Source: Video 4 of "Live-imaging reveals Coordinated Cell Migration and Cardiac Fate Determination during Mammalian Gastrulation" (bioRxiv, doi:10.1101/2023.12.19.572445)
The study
The authors culture mouse embryos from gastrulation to heart tube stages on a light-sheet microscope, follow single mesodermal cells and their descendants by hand, and relate their paths to the cell type they become.

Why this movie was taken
It is one of three example movies (Videos 3-5), each following one progenitor, shown along the xy and yz axes. Embryos carry T-nEGFP-CreERT2, a Cre-dependent R26 tdTomato reporter and cTnnT-2a-eGFP. Low-dose tamoxifen (0.02 mg/g) gives lasting tdTomato in scattered cells of the T/Bra lineage and their descendants; eGFP reports cardiac troponin T, a cardiomyocyte marker. Orange is most likely tdTomato and blue eGFP; the caption does not give the colours. The arrow in the first frame appears to mark the followed cell or cells. The last frame appears to be the section view. Images were acquired every 2 min; the clock reads 00:00 to 19:32, probably h:min. Scale bar 50 µm. Which recorded embryo this is, and its exact tamoxifen time, are not stated.

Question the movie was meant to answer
Where do the descendants of the followed cell end up relative to the cTnnT-eGFP-positive layer, and do they express the reporter?

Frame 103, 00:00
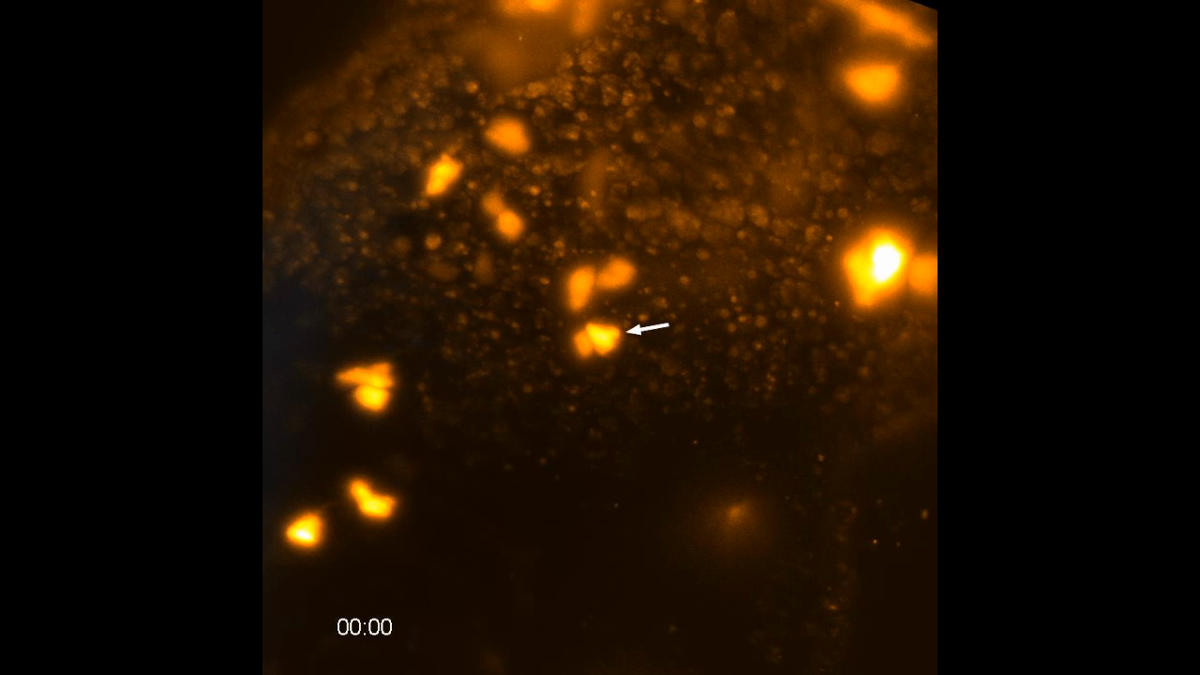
The system is the mesoderm of a living mouse embryo, here probably at a stage before the heart tube forms. Epiblast cells that switch on T/Bra pass through the primitive streak, become migratory and spread between the outer endoderm and the epiblast. From other work, those reaching the heart-forming region assemble into an epithelial sheet whose cells become cardiomyocytes, while others become endocardium, pericardium or non-cardiac mesoderm. T-driven CreERT2, activated by little tamoxifen, recombines only a few cells, and their descendants keep tdTomato even after T is turned off. The opening title names this clip an endocardium progenitor, which is the authors' call from the full tracking; the test here is where the descendants settle and whether they build contractile machinery, reported by cTnnT-eGFP.

At 00:00 the tdTomato cells are scattered, many in touching pairs or small groups. Some pairs may be recent sisters, though recombined neighbours would look the same. Several cells are angular or tapered, which fits motile mesenchyme. The arrow points to the bright cell of a touching bright-and-dim pair, so the bright one is most likely the founder; two more labelled cells lie beside them. The faint granules around them are probably autofluorescent vesicles in endoderm. No cTnnT-eGFP layer is evident; a weak haze at one margin could be background or T-nEGFP, so myocardial differentiation is not yet detectable.

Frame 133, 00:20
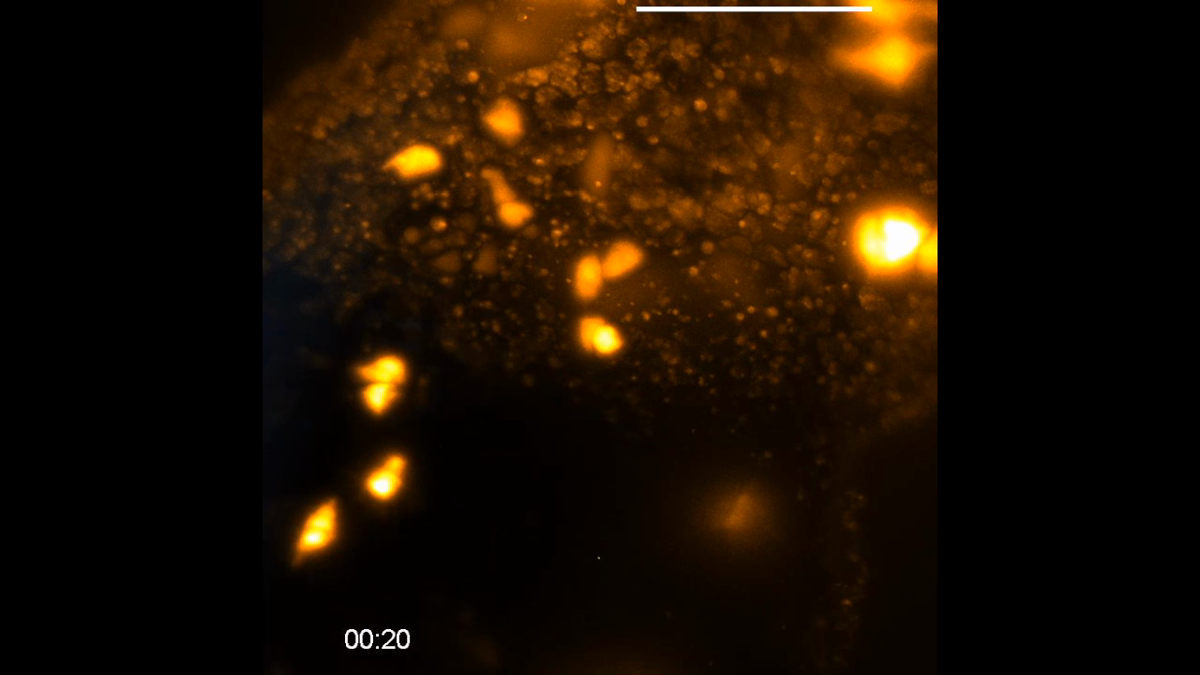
The labelled mesoderm cells are actively remodelling their shape while mostly keeping their neighbours, as expected of mesenchyme crawling with short protrusions. One peripheral cell stretches from a compact form into a spindle with a tapered end. Another, nearer the top of the group, swings its long axis and moves about 5-7 µm relative to nearby labelled cells in 20 min, roughly 0.3 µm/min. Probably actin-driven protrusion and changing adhesion underlie this. The endodermal granules and other labelled cells share a shift of about 3 µm. The view stays centred on the followed cell, so this common shift means only that the cell and its surroundings move relative to each other.

The followed cell loses its angular outline and becomes rounder, still pressed against its dimmer partner. It may have retracted a protrusion, turned, or begun rounding for mitosis; no division is visible yet. Its greater brightness coincides with a display change, so it does not show rising tdTomato. There is still no clear cTnnT-eGFP layer.

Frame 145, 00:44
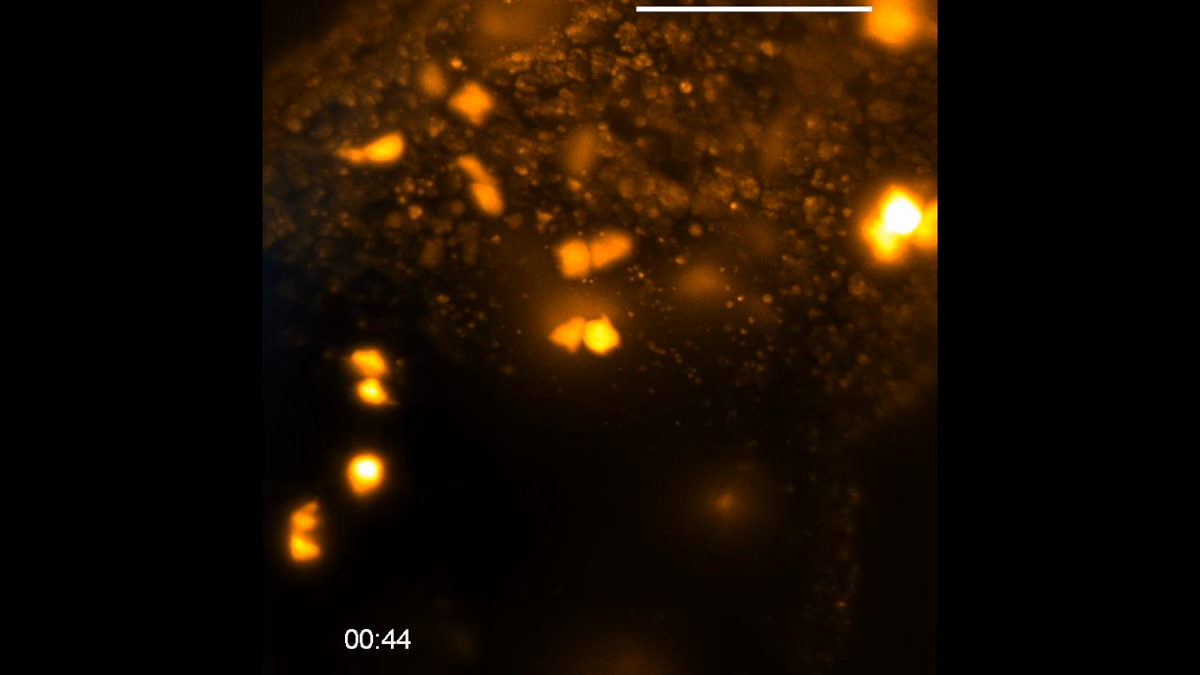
The followed cell appears to resume protrusive activity rather than divide, which weakens the earlier suggestion of mitotic rounding. It briefly extends a thin process around 00:24-00:28, then becomes angular again. Its dimmer partner slides out from behind it and tapers away, their centres moving from roughly 4 to 7 µm apart while they stay in contact. This looks like two existing cells rearranging, probably through protrusion and adjustment of cell-cell adhesion.

Cells farther up the group move about 7-8 µm in 24 min, partly with the surrounding tissue. One lengthens a process in its direction of travel, as expected of a crawling mesenchymal cell. The peripheral spindle bends into two lobes without first rounding, so it is more likely folding or overlapping cells separating than a division. Its neighbour becomes nearly spherical by 00:44 and is now the better candidate for entering mitosis, though retraction could look the same. No cTnnT-eGFP layer is evident yet.

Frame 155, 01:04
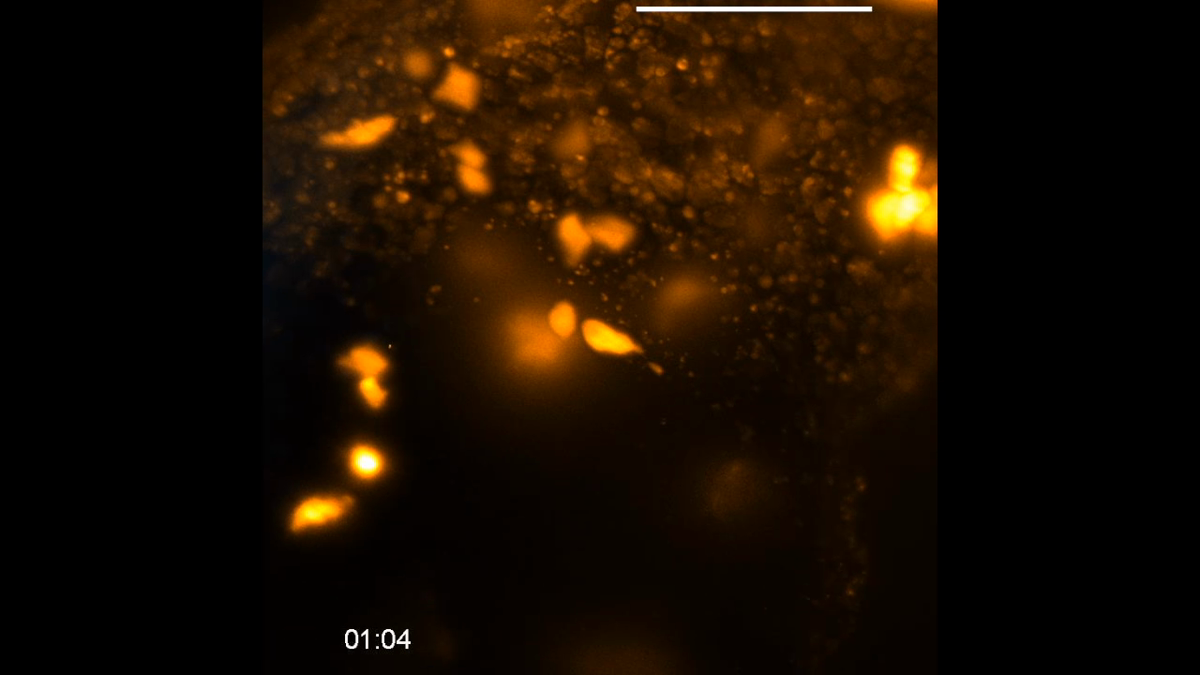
The followed cell now polarises and pulls away from its dimmer partner. It narrows from 00:48, a gap opens between them by 00:52, and by 01:00 it is a teardrop about 14 µm long with its tapered end pointing away from the partner. Their centres go from about 7 to 11 µm apart, so the contact noted earlier was transient. A small tdTomato-positive spot beyond the tip is probably the end of a thin process whose link is too faint or out of focus, though a shed fragment is possible.

The partner, the pair above and the endodermal granules shift 3-4 µm together. With the view centred on the followed cell, this means it advances 3-5 µm relative to all of them, roughly along its protrusion, which suggests active crawling rather than transport with the tissue.

The two-lobed peripheral cell straightens into one spindle, favouring a single folding cell. Its rounded neighbour stays round without dividing, so mitosis remains unproven. A cell emerges from the distant bright cluster, by rearrangement or division. No cTnnT-eGFP layer is evident.

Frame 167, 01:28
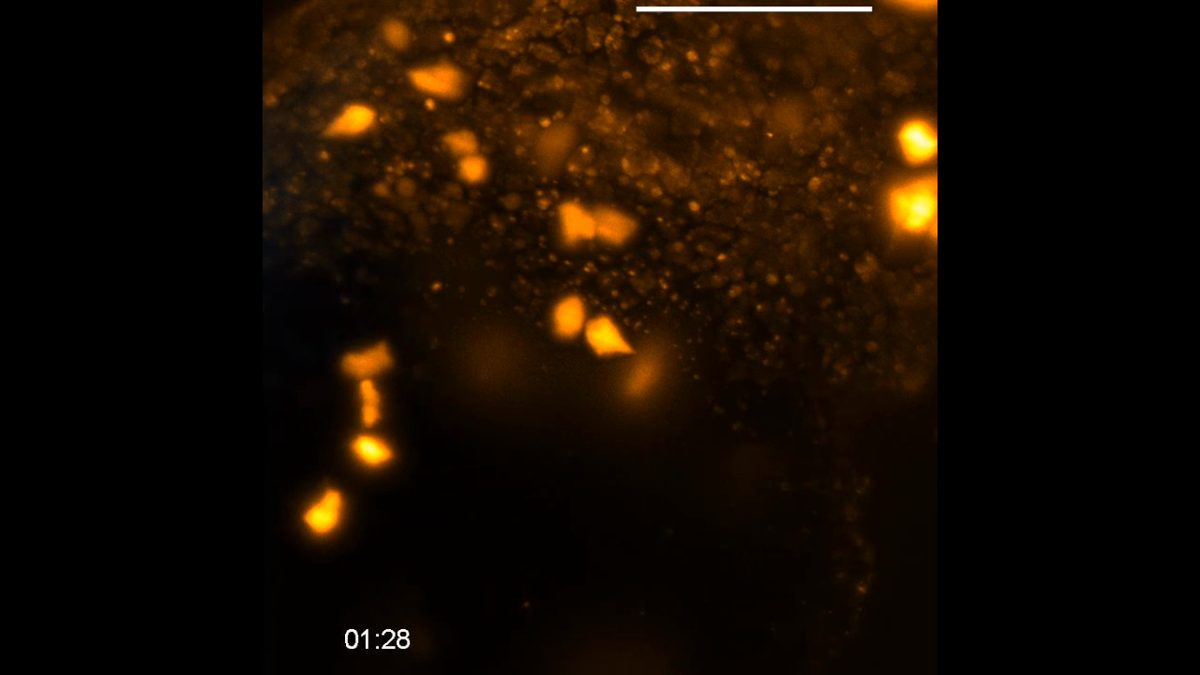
The followed cell explores with a long protrusion and then withdraws it, so its polarised crawl is not sustained. By 01:12 a thin, continuous process links the body to the distal spot, confirming a protrusion tip rather than a shed fragment; the cell then spans about 20 µm. The process shortens from 01:16 and is gone by 01:24, leaving a pointed, kite-shaped body about 12 µm long. The centre-to-centre distance to its partner falls from roughly 11 to 9 µm, reversing part of their separation. Actomyosin contraction after weak adhesion at the tip could explain this. A defocused labelled cell also arrives near the tip, moving about 19 µm in 24 min; contact repulsion is possible, but its different depth leaves contact unproven.

At the periphery, the lower cell of the pair stretches into a narrow column reaching the formerly round cell, which becomes oval without dividing, weakening the mitosis reading. In the distant bright cluster, the emerging cell separates fully. No cTnnT-eGFP layer is evident.

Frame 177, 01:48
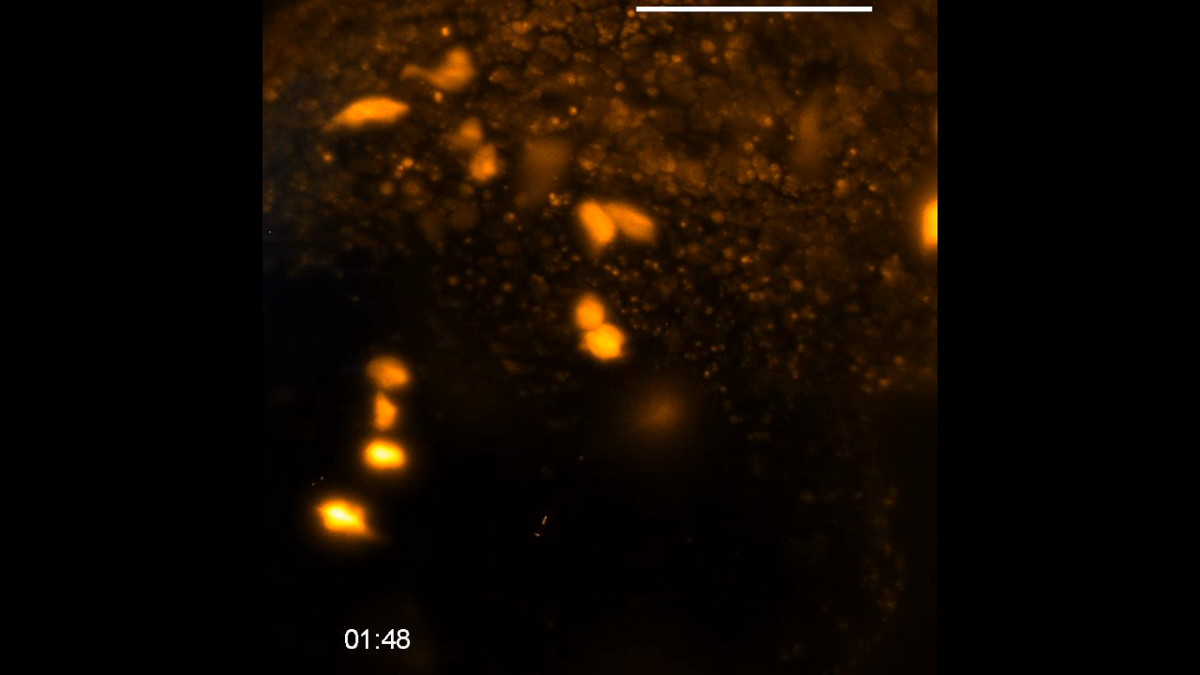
The followed cell ends its outward excursion and re-forms contact with its dimmer partner, so their separation was reversible. It closes the gap by 01:40, loses its pointed tip by 01:44 and becomes compact; their centres go from about 9 to 7 µm apart. The partner shifts about 4 µm with the pair above, the peripheral cells and the endodermal granules. The view is centred on the followed cell, so relative to all of them it is this cell that falls back towards its partner as its protrusion retracts. Renewed cell-cell adhesion may now hold them, but similar behaviour would follow from simple crowding. Compaction could precede mitosis, though corners remain and no division is visible.

The defocused cell moves about 8 µm and blurs further, probably changing depth; this fits mutual repulsion but does not prove it.

At the periphery, the column-shaped cell shortens and the cell above it compacts, while the lowest grows a tapered process. An upper cell stretches from about 11 to 17 µm, mainly at its front. No cTnnT-eGFP layer is evident.

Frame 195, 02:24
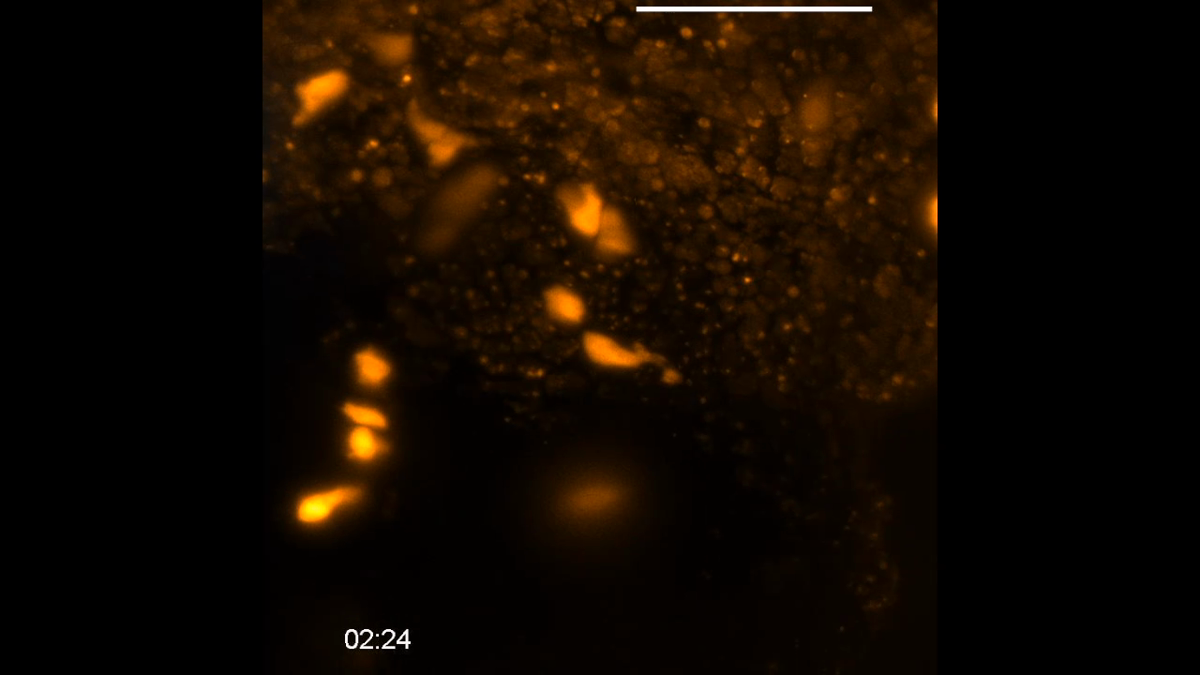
The followed cell repolarises and makes a second excursion, so its compaction was a pause between protrusions rather than preparation for division. By 01:56 it grows a thin process on the side away from its partner, much as before. The two keep contact until about 02:12, but a gap has opened by 02:20. At 02:24 the cell spans about 22 µm, counting a swollen tip on a thin neck, and the centres are about 14 µm apart, the widest so far. The partner and peripheral cells shift 4-6 µm together relative to the followed cell, which the view keeps central, so it advances past them along its protrusion; that fits crawling, though which side is moving through the embryo cannot be told. Probably its contact-free side favours Rac-driven protrusion.

The defocused cell moves about 22 µm farther off. At the periphery, the wedge-shaped cell flattens against its lower neighbour, and the lowest cell replaces its process with one pointing elsewhere. The uppermost cells jump after 02:20, but the granules and the followed cell jump with them, so this is a shift of view rather than migration. No cTnnT-eGFP layer is evident.

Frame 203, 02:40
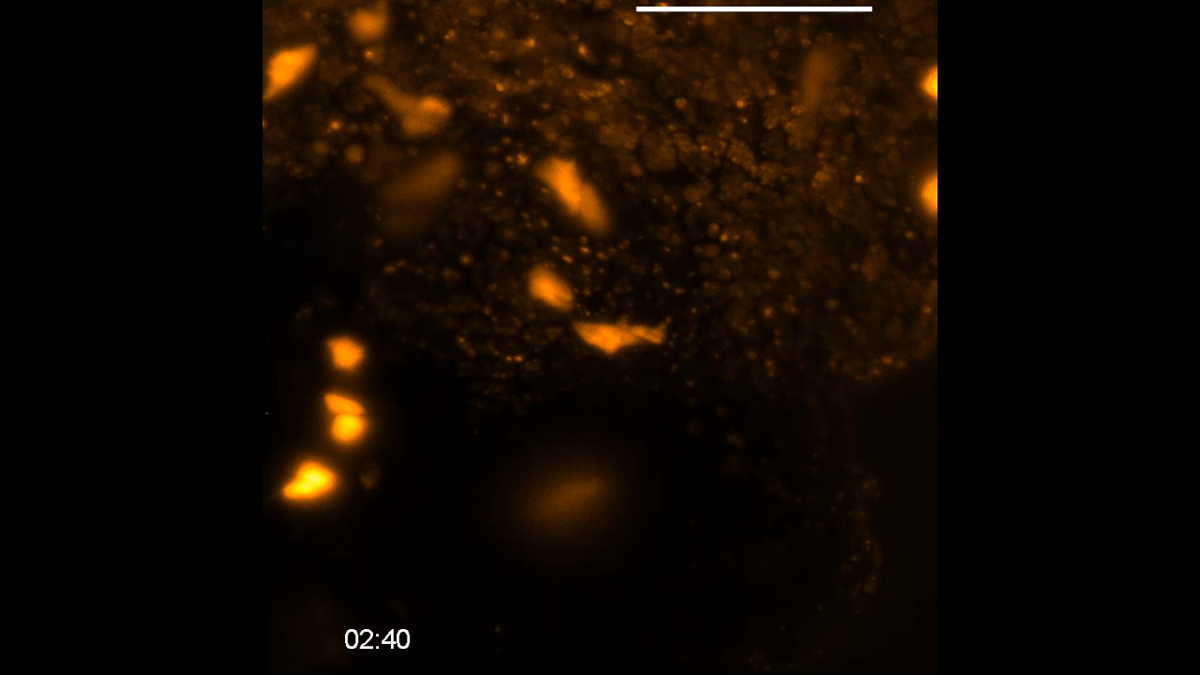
The followed cell replaces its single thin process with a broader, branching front, so the second excursion continues but is re-steered. The swollen tip withdraws by 02:28, shortening the cell from about 22 to 16 µm; by 02:32 a forked front appears, and by 02:40 the cell spans about 20 µm, with side spikes and a pointed rear. The new front is turned roughly 30° from the old one. Probably competing actin-rich protrusions are tested and those that grip the matrix are kept.

The partner moves about 5 µm with the surrounding tissue, while the followed cell gains some 3-4 µm in its direction of extension. Their centres are now about 17 µm apart, although its rear tip stays close to the partner and a fine contact cannot be excluded. The partner briefly turns angular, then oval again.

The pair above lengthens into one aligned spindle, and the lowest peripheral cell withdraws its process. A dim object appears beside it, perhaps a fragment or a deeper cell. No division or cTnnT-eGFP layer is evident.

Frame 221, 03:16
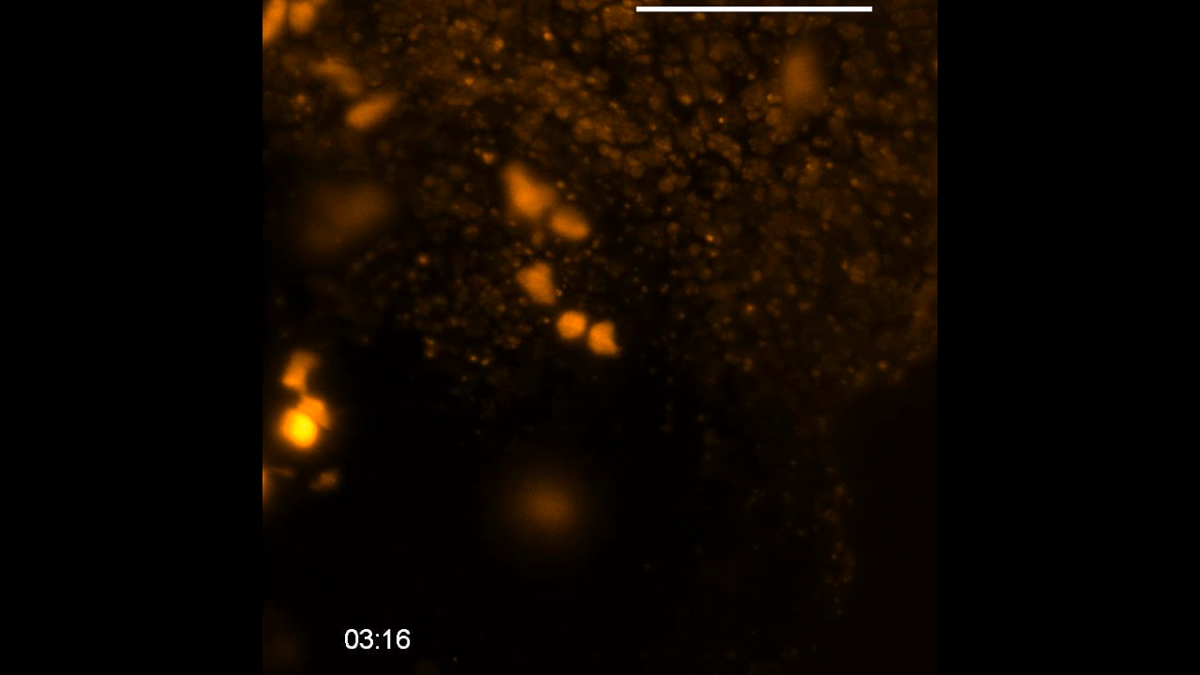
The followed cell divides, giving the lineage its first two visible daughters. It withdraws its forked front by 02:52, shortening from about 20 to 11 µm, and is a smooth sphere about 8 µm wide by 03:04-03:08. Two smaller cells are already present at 03:12, so cleavage took about 4 min or less, and by 03:16 they lie 7 µm apart. Rounding probably reflects disassembly of matrix adhesions and stiffening of the actomyosin cortex, making room for the spindle. The daughters lie within about 25° of the mother's former long axis, perhaps by shape memory, though one division cannot show this. The nearer daughter is round; the outer one already has a corner, suggesting early respreading. Both retain tdTomato.

The dimmer partner sends a thin process to the followed cell at about 02:52-03:00 and appears to touch it again, then withdraws as that cell rounds; it remains interphase-like. The pair above resolves into two cells without prior rounding, so they were probably just overlapping.

At the periphery, the upper cell sends a process to the cells below and appears to touch them; the brightest cell rounds, perhaps before mitosis. No cTnnT-eGFP layer is evident.

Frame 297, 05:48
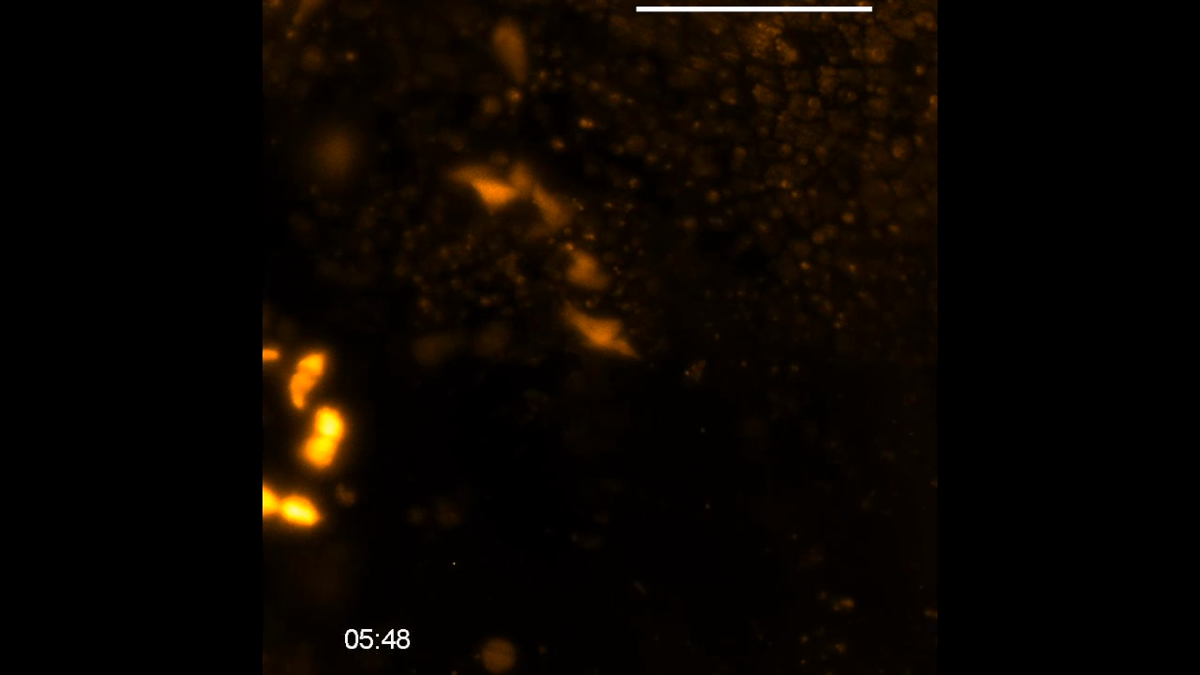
The followed lineage leaves its post-mitotic phase and returns to mesenchymal behaviour, and its two daughters part within minutes. The outer daughter elongates by 03:20, sends a process back towards its sister at 03:28, and then remains a distinct cell throughout, the one the view follows. It is compact and angular by 03:40-04:04, folds into two lobes around 04:20-04:40, becomes broad and many-pointed around 05:16-05:24 while nearly touching the next labelled cell, and ends as a spindle tapered at both ends. Renewed matrix adhesion and actin-driven protrusion probably underlie this respreading.

The inner daughter elongates at 03:24 and settles against the dimmer partner by 03:28, dimming as though it changes depth. The partner rounds by 03:40 and divides between 03:44 and 03:48, and the inner daughter then mingles with its two products, so its later identity is uncertain. The next labelled cell, 14 µm from the spindle at 05:48, traces back more easily to one of the partner's daughters, but overlap at 03:52-04:00 leaves the sister possible.

By 05:48 the group forms an arc of elongated, partly touching cells. More strongly tdTomato-positive cells come into view at the periphery, probably carried in by relative tissue movement; the previously rounded cell is not clearly seen dividing. No cTnnT-eGFP layer is evident.

